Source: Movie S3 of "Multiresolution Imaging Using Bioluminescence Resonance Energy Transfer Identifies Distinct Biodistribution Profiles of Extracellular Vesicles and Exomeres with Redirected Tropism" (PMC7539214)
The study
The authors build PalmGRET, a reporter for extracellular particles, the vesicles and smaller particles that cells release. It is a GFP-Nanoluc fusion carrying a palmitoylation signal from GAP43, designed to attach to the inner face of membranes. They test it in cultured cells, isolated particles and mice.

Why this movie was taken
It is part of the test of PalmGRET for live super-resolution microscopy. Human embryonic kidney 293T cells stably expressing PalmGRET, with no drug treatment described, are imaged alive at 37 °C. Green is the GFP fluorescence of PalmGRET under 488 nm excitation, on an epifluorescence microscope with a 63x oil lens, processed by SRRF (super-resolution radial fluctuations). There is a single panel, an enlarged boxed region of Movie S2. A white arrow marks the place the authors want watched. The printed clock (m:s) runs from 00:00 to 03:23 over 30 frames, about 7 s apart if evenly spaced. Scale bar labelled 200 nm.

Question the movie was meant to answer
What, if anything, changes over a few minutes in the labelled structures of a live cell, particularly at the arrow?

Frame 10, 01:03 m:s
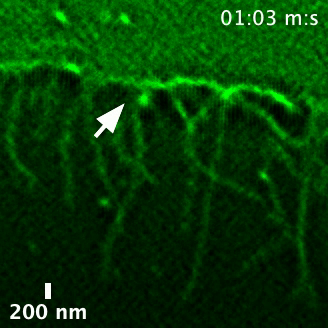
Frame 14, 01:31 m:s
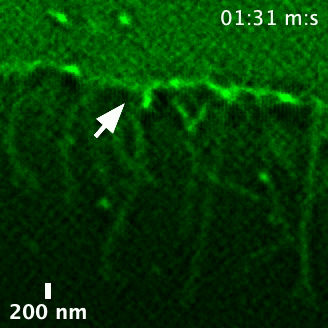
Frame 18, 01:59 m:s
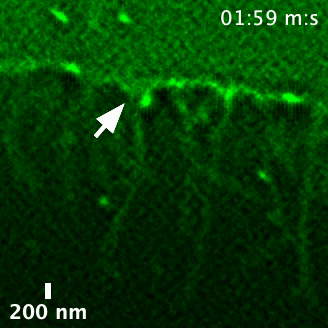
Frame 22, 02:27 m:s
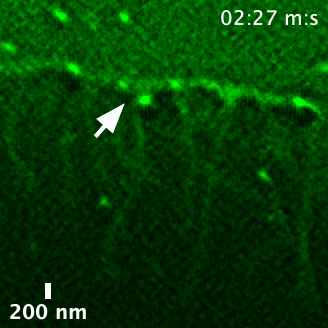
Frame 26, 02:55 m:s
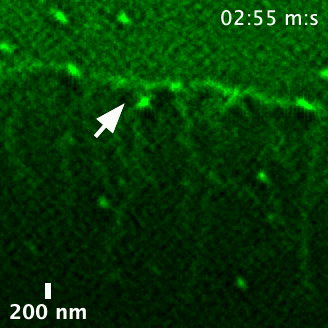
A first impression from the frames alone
One membrane bead rounds, stretches and rejoins repeatedly, then ends farther out on a neck. The frames show a stub becoming a bead (01:03), a rod (01:31), a bead (02:27), a rod (02:48), a bead (02:55) and a necked bead displaced outward (03:23). The bead stays bright while the adjoining margin fades, so simple dimming of the whole area does not explain it. A vesicle that had been severed would not be expected to rejoin at one site more than once. Inference: this is a stalled or reversible bud, or a membrane reservoir at a tether base that fills and empties with tension. Reversible necking on a scale of tens of seconds would matter when bead-and-dim-neck images are scored as particle release. A base flexing through focus remains a real alternative.

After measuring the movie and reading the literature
A membrane knob sways without visibly detaching
In one cell, one tiny bright knob on the cell edge moves out, back and out again by about a fifth of a micrometre over three minutes, and in none of the 21 frames measured is a gap seen between it and the cell, so the movie shows neither release nor repeated breaking and rejoining.

The decisive tests of cause cannot be run: there is no z-series, raw data, actin or scission marker, or bleaching. What follows concerns one bead in one cell.

The arrow marks a bright knob at the edge of a 293T cell. It was proposed that the knob rounds, stretches and rejoins the cell repeatedly, as a reversible bud or membrane reservoir.

The rejoining is not seen. From frame 10 to 30 the best path from knob to cell is as bright as the cell interior or brighter in 21 of 21 frames (1.04-1.56). Two visibly detached spots score 0.19 and 0.09, and simulated separate beads 8-19 px from the edge score at most 0.86. The test is weak at 6 px and cannot see breaks between frames or overlap in depth. In frames 1-6, before the knob is distinct, the measure is lower (0.77-0.90) and not informative.

The motion is real. A stub grows from the margin in frames 3-9. The knob then goes out to y 101.8 (frame 13), back to 94.9 (15), out to 101.5 (19-20), slightly back to 99.2 (23) and out to 106.9 (30). Its detrended scatter is 2.0 px against 0.24-0.41 px for four static spots. The wide-field movie of the same recording agrees (r = 0.97) but is not a repeat. So there is one clear recoil, about 0.2 um, near SRRF resolution (156 nm on dense labels), and one small one.

The stretching is weaker. Frame 14 is a clear rod (2.58; noise limit 1.59), but the second named rod, frame 25, is borderline (1.63). Shape does not follow position (r = -0.24).

Meanwhile fine lines fade across the field and haze grows, fitting bleaching, focus change or both. This could help a tilted stub look round, but would not cause a quick lateral recoil. An attached stub or process base that sways and changes length is the simplest reading (inference). HEK293 filopodia twist and buckle. A stalled bud remains possible; failed scission is known for HIV Gag particles.

The nearest paper, on PalmGFP in 293T cells, already shows bud-like structures; only the out-back-out path is added. The source paper calls this an 'EP protrusion-like event' (Fig 4c). Its five panels begin at 01:59, after the clear recoil, and read as nearly steady outward growth. Figures 1 and S5 are stills. The full movie is less directional and shows no release: a useful caution, of low interest.

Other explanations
Stalled or reversible microvesicle bud: about 17%. For: a knob with a dimmer connection, net outward end position, no severance needed. Against: the connection is brighter than the cell interior throughout (21 of 21), no scission, neck width below resolution, one clear recoil only.
Membrane reservoir filling and emptying with tension: about 10%. For: round and rod forms. Against: only 1 of 2 named rods holds, shape does not follow position (r = -0.24), bead intensity is clipped, tension unmeasured.
Mainly focus, SRRF or display effect: about 11%. For: line-like detections in Movie S2 cells fall from 444 to 143 while round ones hold (507 to 546) and haze rises; noise rises in Movie S3. Against: lateral recoil is 5-8 times static-spot scatter. Focus could still make the rounding.
Severed vesicle recaptured: about 2%. No separated frame; a break under about 8 px or between frames is not excluded.

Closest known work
Nearest: PMC4435621 (opened in passages), Lai 2015: live 293T cells with PalmGFP show bud-like structures on surface and processes and EV-like structures at projection tips. Same cell line and label family; left as new is only the out-back-out path of one attached knob. PMC8960877 (opened): filopodia twist, buckle, grow and shrink, HEK293 included; explains such motion, not a persistent bead. PMC6080951 (opened): repeated ESCRT-III/VPS4 waves before scission in about 20% of HIV Gag traces; viral, no visible recoil. PMC8448080 (opened): review of EV shedding from protrusions. PMC7018976 (opened): model of ellipsoidal, cylindrical and unduloid beads on membrane tubes. PMC4990649 (opened): SRRF, 156 nm on ultra-high-density data. Searches showed no title or abstract on reversible budding of a non-viral microvesicle at one site; that is a limited search.

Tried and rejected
A check: wrong bead coordinates, discarded. A check: bead-to-margin distance jumps between two margin definitions, not used. A check: printed nothing; rerun as a check. A check: Movie S2 track slipped onto the margin, replaced by the registered track. A check: edge comparison mixes beads with filaments, weak context only. The first report had no control for the no-gap measure; a check adds it. The straight-line minimum in a check (1.39-2.31) ends 16 px inward, inside or near the margin, and is not used as separate proof. Bead volume and neck intensity as physical amounts: abandoned because of clipping and SRRF processing.

